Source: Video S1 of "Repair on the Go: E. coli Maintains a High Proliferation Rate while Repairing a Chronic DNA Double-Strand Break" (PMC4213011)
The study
The authors put a 246 bp interrupted palindrome (PAL) into the lacZ locus of the E. coli chromosome. During replication it can form a hairpin on the lagging-strand template, which the SbcCD nuclease cuts; the break can be repaired from the sister chromosome, and repair keeps the palindrome, so breakage can recur each replication cycle. They ask how this affects the SOS response, growth, viability, mutagenesis and cell length.

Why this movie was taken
It is one of four time-lapse movies of live cells, covering PAL+ or PAL− with SbcCD+ or SbcCD−. This one is labelled PAL+ SbcCD+, the only combination expected to suffer the break; the other three are controls. Single panel, greyscale transmitted-light view with cells darker than the background; no fluorescent marker is visible. 226 frames, 320 by 240 pixels. No clock or scale bar is visible in the supplied frames; frame interval, total duration and movie scale are not given in the main text.

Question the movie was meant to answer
How do individual cells subject to this recurring break grow and divide over time?

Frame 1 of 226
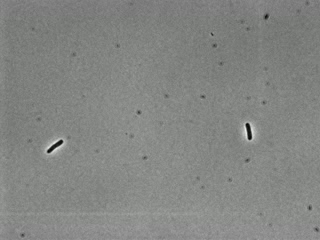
Two solitary *E. coli* founder cells, far enough apart to seed separate microcolonies, are about to show whether a lineage can keep dividing while its chromosome is broken again and again. A rod like this normally elongates by inserting new peptidoglycan along its side wall, copies and segregates its chromosome, then assembles an FtsZ ring at midcell and splits in two.

In this strain, each replication fork passing lacZ can expose a palindrome hairpin that SbcCD cuts. In *E. coli* generally, RecBCD processes such ends and loads RecA, which pairs the broken arm with the intact sister. The same RecA filaments can trigger the SOS response, whose product SulA blocks FtsZ. For this palindrome, however, later work found the extra cell length largely independent of SulA, with growth rate unchanged, and linked it to late separation of sister nucleoids and late completion of division [PMC6959608]. Either route would give longer cells without stopping growth; occasional death is another possible cost.

At the start, both cells look intact: uniformly dense, smooth-sided rods, roughly four to five times longer than wide, with no sign of filamentation or lysis. The cell on the left is slightly longer and faintly bent or narrowed near its middle, too subtle to call a septum. The unlabelled view reports shape and density only, so breaks, repair and SOS induction remain unseen, and growth rate cannot be judged from one frame.

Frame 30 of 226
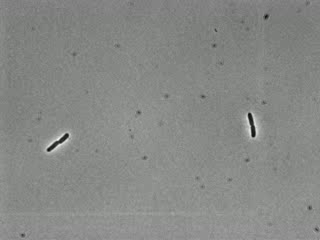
Both founders are completing a division cycle, so whatever breakage they carry has not stopped growth or blocked septation. Each rod lengthens by roughly 40–50% at nearly constant width, as expected when new peptidoglycan goes into the side wall. A waist then appears and deepens in both cells, becoming a clear cleft by now, so the FtsZ-directed division machinery is probably building septal wall inward. The right-hand cell pinches almost exactly at its middle, the left-hand one slightly off-centre. Whether cytoplasm still connects the daughters cannot be resolved.

Midcell placement suggests that the Min system and nucleoid occlusion are working and that the sister chromosomes have largely cleared the division plane. If breaks occurred this cycle, they were probably repaired in time, or any SulA made was too little or too brief to hold FtsZ off. The left cell's faint early narrowing may have been this septum beginning. Without a control, a modest delay cannot be excluded.

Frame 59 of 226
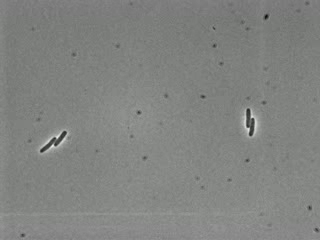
Both divisions are now complete, and all four daughters are growing. As each pair slips out of line, the sisters' new poles slide past each other and overlap side by side, so they are no longer rigidly joined. The right-hand pair shifts first and the left-hand pair follows. Amidases activated through EnvC and NlpD normally split the shared septal peptidoglycan at this step. Continued elongation, with friction or adhesion along the surface, probably then buckles the pair into this arrangement.

Each daughter lengthens by about 40–50% at steady width, back to around its founder's starting length. The left-hand sisters remain slightly unequal, preserving their off-centre division. None shows a clear new waist, but at this length that is expected and is not evidence of an SOS block.

Growth in all four daughters argues against an immediate loss of either sister in a pair. It does not prove successful repair, since cells with damaged chromosomes can keep elongating for a while; their next divisions are a better test.

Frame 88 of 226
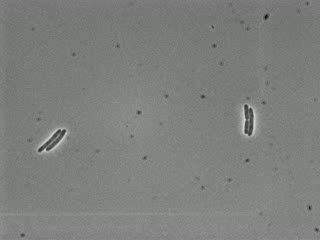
All four daughters are finishing a second round of elongation, and one has begun to divide again, so the lineage that passed through the first division still assembles a septum. In the right-hand pair, the left sister develops a distinct midcell waist late in the interval, probably an FtsZ ring guiding inward wall synthesis. Its sister and the left-hand pair show no equally clear cleft.

Each cell gains roughly 45–55% in length at steady width, reaching about the length at which the founders pinched. The undivided three are therefore not filaments, and lagging their neighbour slightly fits ordinary variation between sisters; a brief SulA delay is possible but unproven. Any breaks made this cycle have probably been repaired in time in the constricting cell, though this view cannot show it.

Sisters now lie almost fully side by side, as growth from both ends of the overlap, with probable lateral adhesion, slides them past each other. This is normal early microcolony packing.

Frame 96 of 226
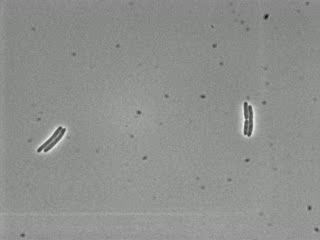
The left sister of the right-hand pair is carrying its septum toward completion while the other three cells keep elongating. Its midcell waist deepens into a sharp notch separating two nearly equal halves, so septal wall synthesis has continued inward without stalling; whether the cytoplasm is already sealed cannot be resolved.

All four cells lengthen by roughly 10–13% at steady width. That matches the proportional rate of the previous interval, so side-wall growth is neither slowing in the constricting cell nor in those that lag behind. Any breakage here is not visibly limiting biomass growth.

The three undivided cells, still without a clear cleft, are now somewhat past the length at which the founders pinched. Mild SulA inhibition of FtsZ could cause this, but normal size variation, or rings assembled but not yet constricting, would look the same. The left-hand sisters stay smooth and pressed together, gently bowed, with no bulging or lysis.

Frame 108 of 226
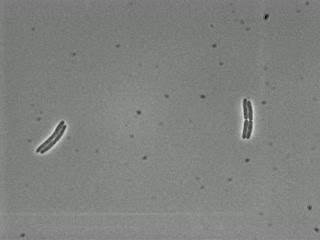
The second septation is spreading through the right-hand pair: the left sister's halves are now distinct, and the right sister, smooth at the start, quickly forms a deep midcell cleft at nearly the same level. Its lag behind its sister was therefore a short delay, not a lasting SulA block. FtsZ-guided wall synthesis has probably run almost to closure in both, though a sealed septum cannot be confirmed. The near-central cleft also suggests that any breaks were repaired well enough for the sister chromosomes to clear midcell.

The left-hand sisters keep growing without a clear cleft; slight edge unevenness in the shorter one is too weak to call a septum. They lengthen by about 20%, at much the same proportional rate as before and similar to the other pair, and now clearly exceed the founders' pinching length. Division has thus lagged growth here. Mild SOS inhibition or slow chromosome segregation could explain this, but so could ordinary cell-to-cell variation. Neither cell swells or lyses.

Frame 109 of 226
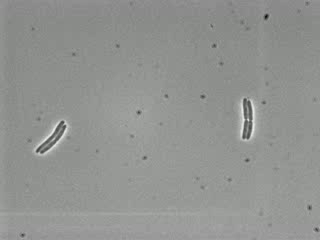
Neither microcolony visibly changes state in this single-frame step. In the right-hand group, both midcell clefts stay as deep and as central as before, and the four halves remain end to end and side by side. The septa have therefore neither reopened nor visibly split further, and whether the last cytoplasmic connection has closed still cannot be resolved.

The left-hand sisters remain long, smooth and gently bowed, with no clear waist. The faint edge unevenness in the shorter one has not sharpened into a cleft, so their division still lags growth, but one frame cannot separate mild SOS inhibition from ordinary variation. At the earlier rate, each cell should lengthen by only about 1–2% per frame, too little to measure here, so the apparent standstill is not evidence of growth arrest. All cells keep their density and outline, with no sign of lysis; the brighter background is an imaging change.

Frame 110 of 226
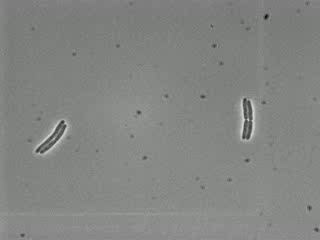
The system does not measurably advance in this single-frame step, but the shorter left-hand sister may be starting to divide. A slight indentation lies close to its midcell in both frames and looks marginally crisper now. Because it recurs at the place where an FtsZ ring would be expected, it could be an early constriction rather than random edge unevenness. The sharpening itself is within frame-to-frame variation, so a deepening cleft is needed to confirm it. If it does deepen, whatever held division back in this cell was at most a delay.

Its longer sister remains smooth and bowed, with no convincing waist, so its division still lags growth. In the right-hand group, the two central clefts are unchanged, and closure of the septa still cannot be judged. No cell swells, lyses or loses density.

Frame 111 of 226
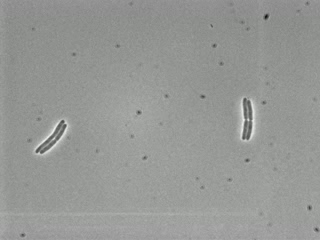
The shorter left-hand sister is now more convincingly dividing. The slight midcell indentation suspected in the last note reappears at the same place and reads as a distinct notch between two roughly equal halves. Its fixed position supports a real constriction, probably an FtsZ ring guiding septal wall inward after the sister chromosomes have largely cleared midcell. The image is also crisper in this frame, so the apparent one-frame deepening should not be read as a burst of septation; the cleft was probably already there but blurred. Any SulA inhibition in this cell was therefore probably a delay rather than a lasting block, although the cell divides at a greater length than its founder did.

Its longer sister still shows no convincing waist, so it remains the one cell whose division clearly lags growth. The right-hand group's two clefts are unchanged, and growth is too small to measure over one frame. No cell lyses or swells.

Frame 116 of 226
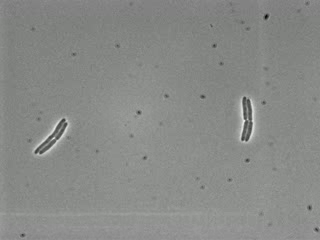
The shorter left-hand sister is now clearly dividing. Its midcell notch stays in place and deepens into a gap between two nearly equal halves, so septal wall synthesis has probably run close to completion. This confirms the constriction suspected earlier and makes a lasting SulA block unlikely in this cell, which divided late relative to its length but did divide.

Its longer sister may be following: a slight narrowing appears near its middle late in the interval, level with the neighbour's cleft. The neighbour's halo could mimic this, so the waist needs to persist and deepen.

In the right-hand group, the paired halves begin to bend at their clefts, forming a shallow angle. Growth pushing against a weakening junction probably causes this, as amidases split the septum, although a remaining wall link cannot be excluded. Both groups lengthen by roughly 6–9%, in line with the earlier rate, so neither division nor any ongoing repair visibly slows growth.

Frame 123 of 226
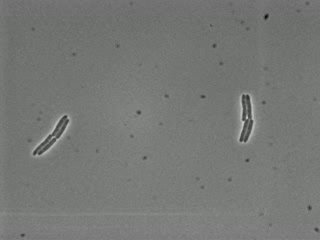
The last undivided cell, the longer left-hand sister, is now completing its second division. The slight narrowing suspected near its middle persists and deepens into a clear gap between two similar halves, so it was a real constriction rather than its neighbour's halo. FtsZ-guided septal synthesis has probably run close to closure. This cell divided latest and at an unusually long length, but a lasting SulA block is now unlikely; a transient SOS delay or normal variation would both fit.

The right-hand daughters are separating further. Their shallow bend sharpens steadily, and the lower pair's new poles shift sideways past the upper pair's, so the old septa no longer hold the halves in line. Amidase splitting of septal wall, with growth pushing the poles together, probably causes this.

Both groups lengthen by roughly 7–12%, and no cell lyses. Both founder lineages have thus reached an apparent eight-cell total without visible loss, although septal closure and break repair remain unseen.

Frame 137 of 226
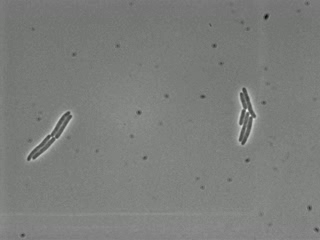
A third round of division has begun: the upper-left cell of the right-hand group splits into two nearly equal daughters, bringing the visible total to nine. Its midcell waist appears early and becomes a clear gap within a few frames, probably as the FtsZ-guided septum closes. It pinches at about the founders' pinching length, roughly 40 frames after its mother did, against about 55 frames between the two divisions before. Its mother was also the first cell to constrict in the previous round, so this branch is keeping a short cycle rather than recovering from a delay. Any breaks in it have probably been repaired without holding up septation much.

The lower daughter is then displaced alongside the lower cells, and the upper-right cell's inner pole swings outward past its neighbour, as growth breaks the end-to-end alignment.

The other seven show no clear cleft, though they lengthen by roughly 20–30% at steady width and most now exceed the length at which that cell pinched. A repair-linked delay or ordinary variation could explain this spread. No cell lyses.

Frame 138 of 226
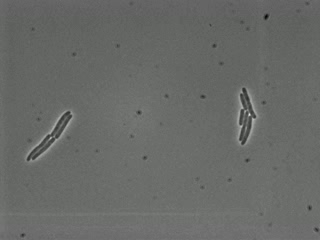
The newborn sisters in the right-hand group are rearranging rather than any new cell dividing. The lower newborn's inner pole swings slightly outward, turning it more parallel to its lower neighbour, whose own pole moves into the space beside it and closes much of the gap below the upper newborn. The two new poles are therefore no longer held rigidly in line, which supports septal splitting after the ninth cell formed. A shift this quick exceeds one frame's expected growth, so it is probably a small release of built-up pushing and adhesion.

The long upper-right cell and the lower-left one show faint unevenness near midcell. Either could be an early constriction, but the contrast is crisper here, so persistence is needed. The left-hand four are unchanged, with no clear new clefts; one frame cannot reveal an SOS delay. No cell lyses.

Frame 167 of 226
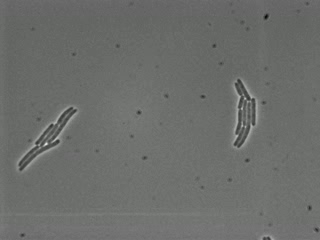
The third round of division is sweeping through both microcolonies, but unevenly, leaving some branches growing without dividing. In the right-hand group, the faint unevenness in the upper-right and lower-left cells becomes real midcell septa, and both split early. The upper-right cell's outer daughter then swings down beside the lower cells. The upper newborn divides again soon afterward, giving two short cells, and its sister develops a midcell notch in the last few frames, probably its own septum. In the left-hand group, the lower-left cell splits first and the upper-left one follows, for about 14 cells in all, or 15 if that last notch is counted.

Three cells lag: both right-hand members of the left-hand group and the strongly bent lower-right cell of the other. Each lengthens by roughly 55–60%, about 1.5% per frame as before, without a clear cleft, so growth continues while septation waits. The bent cell is now nearly twice the founders' pinching length. Sister chromosomes held together by repair would fit, as might SulA acting on FtsZ, but so could ordinary variation. No cell lyses.

A separate microcolony starts to grow into the field from its lower edge; it descends from neither founder and is not counted.

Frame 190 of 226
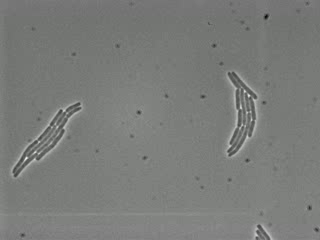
Septation is catching up in the branches that had been lagging, so their long cells were delayed rather than permanently blocked. In the left-hand group, the long lower-right cell separates near its middle early on, and its outer daughter swings in and aligns with the group. The upper-right cell becomes segmented later, and its outer part seems to divide again. Sister chromosomes have probably now separated in these cells; relief of SulA inhibition is another possibility, and ordinary variation remains a third.

Several other cells divide too, including the outer right-hand cell of the other group, for roughly 22 cells in all. There the strongly bent cell splits well above its middle, leaving a lower part more than twice as long as the upper. Such uneven division can occur in long cells, where FtsZ rings are not confined to the centre. The upper-right cell keeps lengthening, by about 40–45%, without a clear cleft as it slides outward. Two inner sisters born early in the third round also lengthen without dividing, so division timing still varies between branches. No cell lyses, and growth continues to buckle and shear the packed rows.

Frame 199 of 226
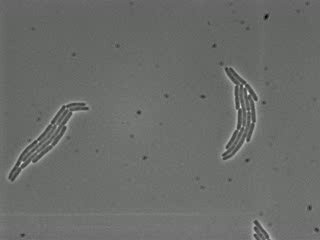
The long upper-right cell of the right-hand group finally divides, so its septation was delayed rather than abandoned. It keeps elongating until a gap appears late in the interval, somewhat nearer its outer pole. Its sister chromosomes have probably separated enough for the septum to close, though SulA relief or ordinary variation in division size remains possible.

The left-hand group divides too: the bottom outer cell pinches off a short end daughter, and the lower-right cell then develops a clear midcell cleft. The bottom cell's neighbour shows a notch at the same level, so it may be the halo of that gap rather than a septum. The visible total is roughly 25.

Cells lengthen by about 10–20%, consistent with the earlier rate. The long, bent lower-right cell of the right-hand group, now the longest there, still shows no definite new cleft, and the two long inner sisters beside it also stay undivided. At the left-hand group's upper tip, two sisters pivot steadily outward as growth pushes against weak pole-to-pole contacts. No cell lyses.

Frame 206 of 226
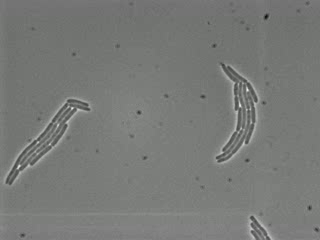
The right-hand group is starting several septations while both microcolonies keep growing. Its left-edge cell just below the upper pair develops a midcell cleft that strengthens and persists, leaving two nearly equal halves. FtsZ-guided wall synthesis is probably nearing closure there, which would bring the visible total to about 26, although a sealed septum cannot be confirmed. On the opposite flank, the upper of the two outer cells shows a new gap near its middle at the end of the interval.

The long, bent lower-right cell is now constricting too: a notch appears toward its outer end in the last few frames, holds its place and sharpens. By then the cell is more than twice the founders' pinching length, so septation has begun late and far off-centre. The two inner sisters beside it, well past the founders' pinching length, still show no cleft. Delayed chromosome separation during repair could explain such lengths, as could ordinary variation.

The groups lengthen by roughly 7–10%, with their ends pushing outward and no lysis. At the left-hand group's upper tip, the paired sisters keep pivoting together, now angling back toward the group's flank. Growth is probably turning them about weak pole contacts while side-to-side adhesion holds them parallel.

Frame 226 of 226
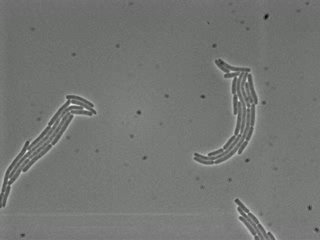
The long, bent lower-right cell of the right-hand group divides at last, but several long cells still have not. The notch toward its outer end becomes a gap by mid-interval and leaves a short outer daughter and an inner one more than three times as long. A septum forming beside an unresolved nucleoid could explain this, but so could normal variation.

Elsewhere in that group, the short cell beside it, both outer right-hand cells and the upper tip's left sister also divide, and the last one's inner daughter swings outward. In the left-hand group, the long cell on the outer flank pinches off an end daughter at the field edge, while growth shears the rows and folds two cells beneath the tip pair. The two founders now have roughly 32 descendants, with crowding making a few uncertain.

The long inner daughter and the two inner sisters beside it show no clear cleft at about two to two and a half times the founders' pinching length. The sisters have not divided since early in the third round, although they kept elongating. Recurrent breakage is therefore compatible with growth and proliferation here, with late completion of division in some cells as its possible cost. Whether these last cells would divide cannot be told. No cell visibly lyses.

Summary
*E. coli* rods elongate by inserting side-wall peptidoglycan and divide through an FtsZ-guided septum. In this strain, SbcCD is expected to cut the palindrome hairpin during replication, and repair uses the sister chromosome. SOS-induced SulA can hold FtsZ back, but later work on this palindrome found the longer cells mainly SulA-independent, with growth rate unchanged, and tied them to late nucleoid separation and late completion of division [PMC6959608]. None of this molecular sequence is visible here.

Two founders pinched near midcell by frame 30, and their four daughters were all growing by frame 59. The second division was staggered: the right-hand pair constricted at about frames 84–106, the left-hand pair at about 111–123, giving eight cells. The third began by frame 126 and spread unevenly, reaching 14–15 cells at frame 167, about 22 at 190 and about 32 at 226. Counts are uncertain because of crowding and because the left-hand group touches the field edge. A third microcolony, entering from the lower edge at about frame 155, is excluded. Cells lengthened steadily by about 1.2–1.5% per frame, without visible lysis.

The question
Cells subject to the expected break keep growing and dividing, but with variable timing and length. Growth is steady while division lags in some branches. Several laggards divide at frames 168–216, yet three long cells in the right-hand group remain undivided at the end, at about two to two and a half times the founders' pinching length. Frames 30, 96, 116 and 167 show the progression; frames 167–226 show long cells dividing or failing to divide.

The movie answers the question partly. It describes growth and division directly, but cannot show breakage, repair or SOS induction. In the three control movies, I see no cell of comparable length at the last frame, which fits a cost of breakage. However, one founder in the unbroken PAL− SbcCD+ control also divided late, long and off-centre, so such delay is not unique to breakage. Two founders per movie are a small sample, no clock gives a doubling time, and the reported fitness loss of 0.6% per generation [PMC6959608] would be invisible here.

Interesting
1. *Some cells become very long while growing normally.* Founders pinched at about 1.4–1.5 times their starting length, whereas three cells at the end far exceed this. Connections between repairing sister chromosomes could delay septum closure; mild SulA activity or chance could also contribute. The lengths are fairly certain, their cause is not. Compare many lineages with the controls and with a *sulA* deletion.

2. *Long cells sometimes divide off-centre.* Very unequal daughters appear by frames 190, 199 and 213, possibly because septa form beside an unresolved nucleoid. In slow growth, repair held the broken lacZ locus near midcell before its sisters separated [PMC6028544]. Confidence is fairly high for the geometry, low for the cause, since a control founder did the same. Image FtsZ and labelled nucleoids together, with outlines tracked by membrane dye.

3. *Delay may run in families.* In the right-hand group, two undivided inner sisters share one mother, while the upper branch divided repeatedly over the same frames. Repair may vary by cell, or size and chromosome state may be inherited. Confidence is moderate for the spread, low for inheritance. Track many lineages with a RecA or SOS reporter, and test whether sisters' delays correlate more in PAL+ SbcCD+ than in the controls.

